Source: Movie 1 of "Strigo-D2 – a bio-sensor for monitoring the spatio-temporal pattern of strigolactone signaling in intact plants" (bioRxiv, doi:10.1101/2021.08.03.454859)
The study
The authors build a two-colour fluorescent sensor for signalling by the plant hormone strigolactone, express it throughout Arabidopsis thaliana plants, and test how it behaves in different tissues of intact seedlings.

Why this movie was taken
It is the cotyledon recording in a set comparing seedling tissues given the strigolactone (+)-5-deoxystrigol ((+)-5DS; 0.5 µM in the matching figure). The seedling is four days old. Green is mVenus fused to the D2 domain of SMXL6, a strigolactone signalling target; magenta is nuclear mCherry, the reference from the same transgene. Both are driven by the 35S promoter, and their ratio is the read-out. Single panel, overlay of both channels; the methods describe confocal stacks (5 µm steps) shown as maximum projections. The time-zero image was taken before the hormone was added, and focus was readjusted before the next time point. The printed clock gives minutes after treatment, 0 to 80 over 9 frames. Scale bar 50 µm.

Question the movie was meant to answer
Do the mVenus and mCherry signals in the cotyledon change after (+)-5DS is added, and if so, when and in which cells?

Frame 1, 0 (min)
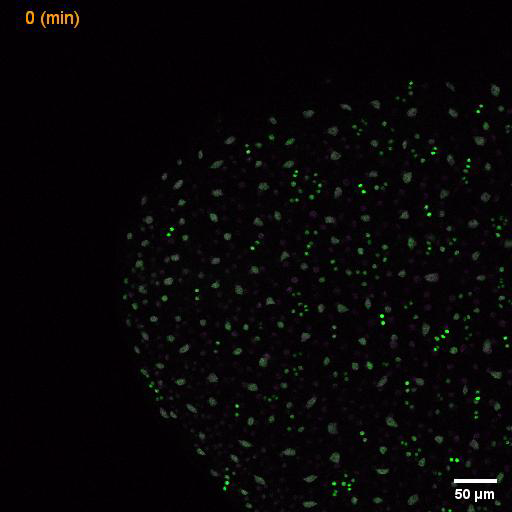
The cotyledon epidermis is at rest, before hormone, with the sensor intact in nearly every nucleus. From other work, strigolactone binds the receptor D14, which then recruits the SCF-MAX2 ubiquitin ligase to SMXL6-type repressors and sends them to the proteasome. The D2 domain is enough to make mVenus a target of this pathway, while mCherry, made from the same transgene, should be spared. A fall in mVenus relative to mCherry therefore reports D14-MAX2 activity cell by cell, and (+)-5DS will test how fast each cell type responds.

The cell types already differ. Large, angular, widely spaced nuclei, probably of endoreduplicated pavement cells, carry mVenus and mCherry in fairly balanced amounts. Small round nuclei, in close pairs or little clusters, are richer in mVenus; the pairs are probably guard cells and the clusters stomatal-lineage cells. Their higher ratio could mean weaker basal strigolactone signalling, but slower mCherry maturation in young cells or different protein turnover would look the same. Between them lie faint spots dominated by the mCherry channel, perhaps deeper mesophyll nuclei or chlorophyll autofluorescence. Because starting ratios vary, each cell's response has to be judged against its own baseline.

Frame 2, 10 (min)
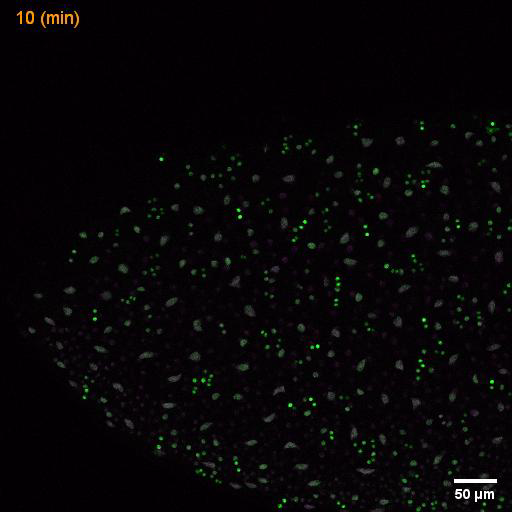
The sensor has barely responded after 10 minutes: most nuclei still hold their mVenus, and the contrast between cell types persists. The cotyledon moved by about 200 µm during treatment and refocusing, yet the pattern of nuclei lets many cells be recognised again. In re-identified pavement cells mVenus falls by about a tenth relative to mCherry, a small but common decline that could be the start of breakdown or a result of refocusing. The re-identified mVenus-rich small nuclei show a change of similar size, so no cell type has yet set itself apart.

The former tip has moved out of the field, and nuclei of one flank have lost mCherry along with mVenus because the curved blade left the imaged depth. Neither is degradation. The pointed end now in view is part of the former side margin, not a new tip, and not growth.

A delay is plausible: (+)-5DS must enter the tissue and bind D14 before MAX2-dependent breakdown can outpace 35S-driven synthesis. This repositioned view is the better baseline for later comparisons.

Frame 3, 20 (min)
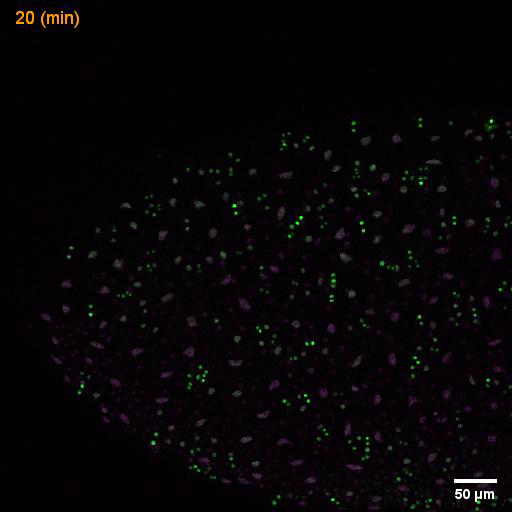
The cotyledon is now responding: between 10 and 20 minutes pavement cells lose on average about 40% of their mVenus-D2 while keeping about 90% of their mCherry. This is what D14-MAX2-driven breakdown would produce once it outpaces synthesis, and it strengthens the faint hint at 10 minutes. General bleaching of mVenus is a poor explanation, because nearby probable guard-cell pairs and stomatal-lineage clusters keep about 85% of theirs.

Pavement cells differ in how far they have gone. Near the pointed end, along the adjoining margin and across the lower blade, about half of the mVenus is gone and many nuclei are now mCherry-dominated; in the centre and along the opposite flank only about a quarter has been lost. Starting ratios were similar in these regions, so the regional lead reflects earlier or faster breakdown, perhaps from uneven hormone entry. Among individual cells, those that started richer in mVenus also tended to lose a smaller fraction.

The stomatal cells may have less D14 or MAX2 activity or take up less hormone. A larger mVenus store alone does not explain them, because the fraction they lose is smaller even beside pavement nuclei of similar brightness.

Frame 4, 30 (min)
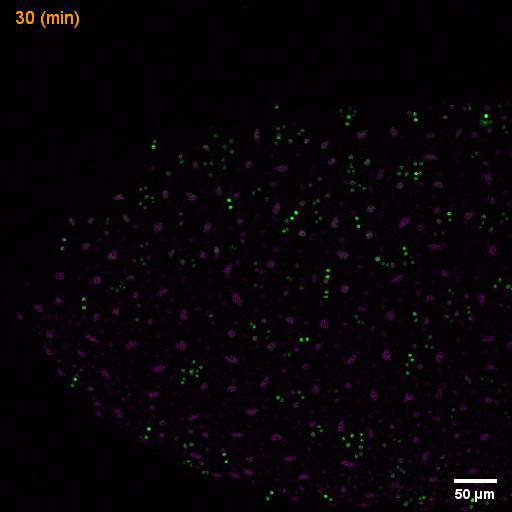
The pavement-cell response has become nearly tissue-wide: mVenus-D2 has fallen to about a quarter of its 10-minute level while mCherry persists in the same nuclei. Many central pavement nuclei that were still balanced at 20 minutes are now mCherry-dominated. The early lead of the pointed end and its margin has not gone, however: pavement cells there and across the lower blade keep about 22% of their mVenus, those along the opposite flank about 40%. Because these regions began with similar ratios, the lag points to later hormone entry or a slower start of breakdown rather than to a richer starting balance.

The small-nucleus cells are not uniformly unresponsive. Several paired or clustered nuclei have become dimmer in mVenus or more neutral, and as a group they keep about three quarters of their mVenus, suggesting that some stomatal-lineage cells are slowly degrading the sensor, although a small depth shift could contribute. The brightest probable guard-cell pairs still hold abundant mVenus. The threefold difference from pavement cells in the fraction remaining is consistent with weaker or later D14-MAX2 activity or less hormone uptake; a larger starting pool alone would not produce it.

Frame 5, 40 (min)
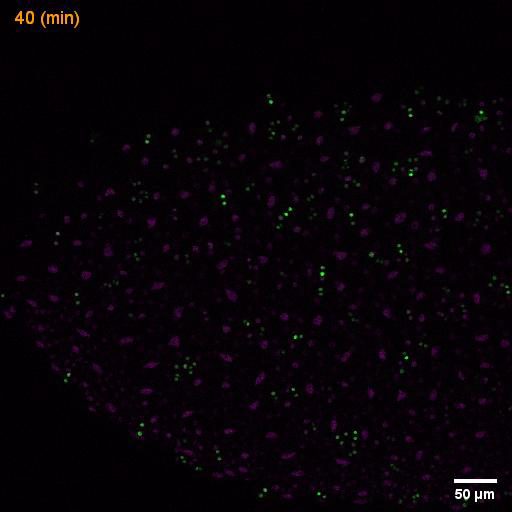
The pavement-cell response is now close to complete across the visible blade, with about a sixth of the 10-minute mVenus-D2 left. Along the flank that lagged at 30 minutes, nuclei that were still neutral have become mCherry-dominated and now match the rest, so these cells were late rather than unresponsive. Pavement cells that crossed over earlier look little different, probably because their mVenus-D2 is near a low level where breakdown balances continuing synthesis, or is too dim to follow in the overlay.

Most of the visible change is now in the small-nucleus cells. Several stomatal-lineage clusters have turned paler or neutral, and some probable guard-cell pairs have dimmed in mVenus; as a group they have dropped from about three quarters to about half of their 10-minute mVenus. This strengthens the earlier hint that these cells also degrade the sensor, only later and more slowly. Focus loss alone would not explain the ratio shift, and additional flank nuclei have even come into view. A few pairs stay strongly mVenus-rich, some with one nucleus brighter than its partner, although partners may lie at different depths.

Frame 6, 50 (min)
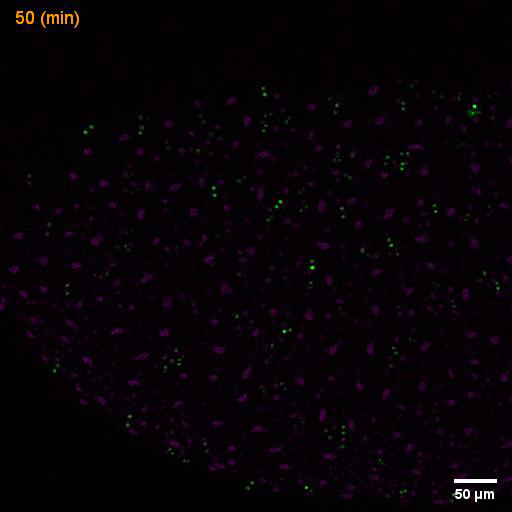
The slower, second phase of the response continues in the small-nucleus cells, while the pavement cells stay mCherry-dominated with little further change, as expected if their mVenus-D2 is already near its floor. Several probable guard-cell pairs and stomatal-lineage clusters that were clearly mVenus-rich at 40 minutes are now dimmer and closer to neutral, and the group retains little more than a third of its 10-minute mVenus. Some overall dimming may be a depth shift, but the move toward neutral fits continuing D14-MAX2-driven breakdown. These cells are therefore probably delayed or slower rather than insensitive.

Sister nuclei do not all keep pace. In one pair, the mVenus-richer nucleus has faded to match its neutral partner, whereas a central pair still has one bright nucleus beside a dimmer one that has been fading since 30 minutes. The two sisters may differ in breakdown rate, but in nuclei this small, depth and movement could also produce the difference. The pair that brightened at the upper margin probably moved into focus rather than regaining sensor.

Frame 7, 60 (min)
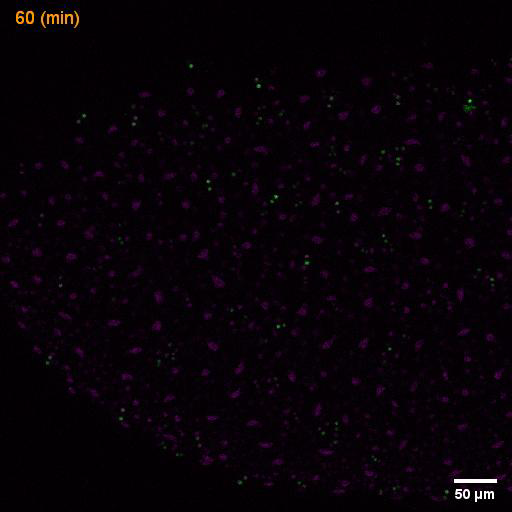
The small-nucleus cells are still slowly losing mVenus-D2, now down to roughly a quarter of the 10-minute level, and the gap between them and the pavement cells keeps narrowing. The stomatal-lineage cluster near the lower flank has faded from mVenus-rich to mostly neutral. Two already neutral pairs near the left edge of the visible blade have dimmed further, with some of their nuclei now leaning toward mCherry. Pavement cells remain mCherry-dominated, with no visible recovery of mVenus, so D14-MAX2-driven breakdown probably still outruns or matches new synthesis.

The central pair's bright nucleus has dimmed, but so has its partner, and a single-frame drop could come from depth. In another probable guard-cell pair the mVenus-richer sister appears to have switched, which degradation cannot do, so depth or movement between channel scans must contribute to sister differences.

Scattered pairs still hold mVenus, consistent with slower or later breakdown. The irregular bright patch near the upper margin persists almost unchanged, while the round nucleus beside it has dimmed. The patch is not nuclear in shape and carries little mCherry signal, so it is probably autofluorescence; its steadiness shows that mVenus-channel detection has not simply failed there.

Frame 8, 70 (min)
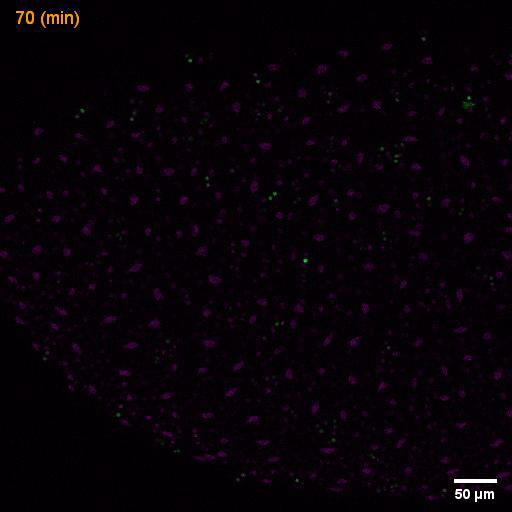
The late phase continues in the small-nucleus cells: more of them are running down their mVenus-D2, so few strongly mVenus-rich nuclei remain. In the left part of the visible blade, one stomatal-lineage cluster has faded almost to background, and a probable guard-cell pair farther in is dimmer and more neutral. Surrounding pavement nuclei keep their mCherry and show no return of mVenus, so D14-MAX2-driven breakdown probably still holds the sensor down.

Not every fading counts as degradation. A neutral pair near the left edge has lost both signals, and new pavement nuclei have appeared along the upper margin, so the blade has shifted in depth again.

One central nucleus is strongly mVenus-rich, brighter than at 60 minutes, while its partner is barely visible. Its dip at 60 minutes was therefore probably a matter of depth, and the brightening is not good evidence that it regained sensor. This nucleus and a bright pair nearby show that mVenus can still be detected well here. They may be late or slow to break the sensor down, or express it strongly; the overlay cannot separate these.

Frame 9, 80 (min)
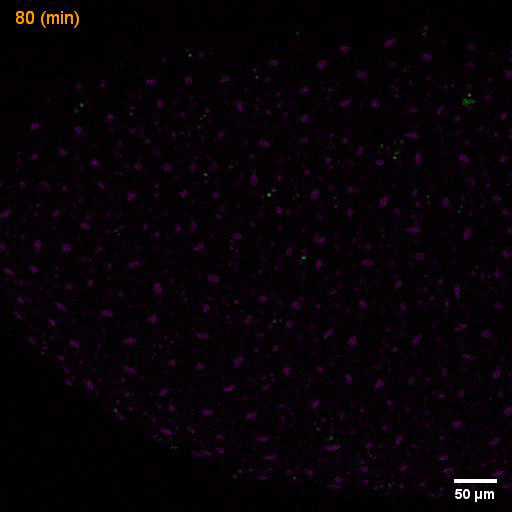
The last mVenus-rich cells are now running down their sensor, so the response that began in the pavement cells reaches nearly every recognisable cell type by the end; in both groups the typical nucleus keeps only about a tenth of its 10-minute mVenus. The central nucleus that stood out at 70 minutes has dimmed sharply. In the bright probable guard-cell pair nearby, one nucleus is now almost neutral and its partner is faint. Pairs toward the upper margin also look paler. Late or slow breakdown therefore fits these cells better than insensitivity.

Pavement nuclei keep most of their mCherry without regaining mVenus, so D14-MAX2-driven breakdown probably still matches or outruns synthesis. The irregular patch barely changes while the nucleus beside it has continued to dim, so a general loss of detection is unlikely, and the patch is probably autofluorescence.

Overall, pavement cells respond mainly between 10 and 40 minutes, reaching half of their 10-minute mVenus at about 23 minutes, and small-nucleus cells more slowly, mainly from about 30 to 80, reaching half at about 40. Without a mock-treated cotyledon, some bleaching or depth shift in the late phase cannot be excluded.

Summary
Strigolactone signalling destroys its own repressors: from other work, hormone-bound D14 works with SCF-MAX2 to send SMXL6-type proteins to the proteasome [PMC9073322]. The D2 domain carries the degradation signal, although full-length SMXL partners may help [PMC13233607], so mVenus becomes a target while mCherry should be spared.

At time zero, large, probably pavement-cell nuclei held fairly balanced signals. Small paired or clustered nuclei, probably guard cells and stomatal lineage, were mVenus-rich. Little changed by 10 minutes. Pavement cells then kept about 61, 25 and 17% of their 10-minute mVenus at 20, 30 and 40 minutes. Small-nucleus cells kept about 85, 76 and 53%, and both groups ended near a tenth. Pavement nuclei kept about 70% of their mCherry, with no visible mVenus recovery, so breakdown probably continued to match or exceed synthesis.

Uniform bleaching does not explain this. The fraction lost differs threefold between neighbouring cells, including nuclei of similar starting brightness, and loss is slight at first and then speeds up. A probably autofluorescent patch changes little while the nucleus beside it fades.

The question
Yes, the signals change, mainly through mVenus loss. mVenus falls relative to mCherry in pavement cells mainly between 10 and 40 minutes: at 20 minutes about 40% of tracked pavement nuclei are mCherry-dominated, at 30 nearly 90% and at 40 almost all. Half of the 10-minute mVenus is gone at about 23 minutes in pavement cells and about 40 in small-nucleus cells, which fade mainly from 30 to 80 minutes. mCherry persists in pavement nuclei, but is too faint in many small nuclei to follow reliably.

The movie answers when and where clearly for pavement cells and partly for small-nucleus cells. It does not prove hormone dependence, because no mock-treated cotyledon is shown and the blade moved and changed depth. The paper's other movies that I compared show the same direction of change, and none is recognisably a mock control. One, of a similar epidermis imaged every 2.5 minutes, repeats the lag and the pavement-first order.

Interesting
1. Small-nucleus cells lose a smaller fraction of their mVenus than pavement cells at the same time, so a higher starting ratio alone does not explain their lag. I am confident of the difference, not whether it comes from less D14 or MAX2, slower hormone uptake or greater new synthesis. Repeat with mock and *d14* controls, and compare D14 and MAX2 levels by cell type.

2. Small nuclei are mVenus-rich before hormone. I am confident of the difference, not its cause: weaker basal strigolactone signalling, slower mCherry maturation or different protein turnover. Compare starting ratios in *d14*, *max2* and strigolactone-deficient plants, and with a degradation-resistant D2 sensor.

3. At 20 minutes, pavement cells along one side margin and the lower blade have lost about half of their mVenus, those in the centre and on the opposite flank about a quarter; the regions match by 40. The pointed end in view after 10 minutes belongs to the former side margin, so this is not a tip-to-base gradient. Starting ratios are similar, which leaves uneven hormone entry, cell maturity or local sensitivity. Apply hormone locally or from the opposite side, and image more often between 10 and 30 minutes in several cotyledons.

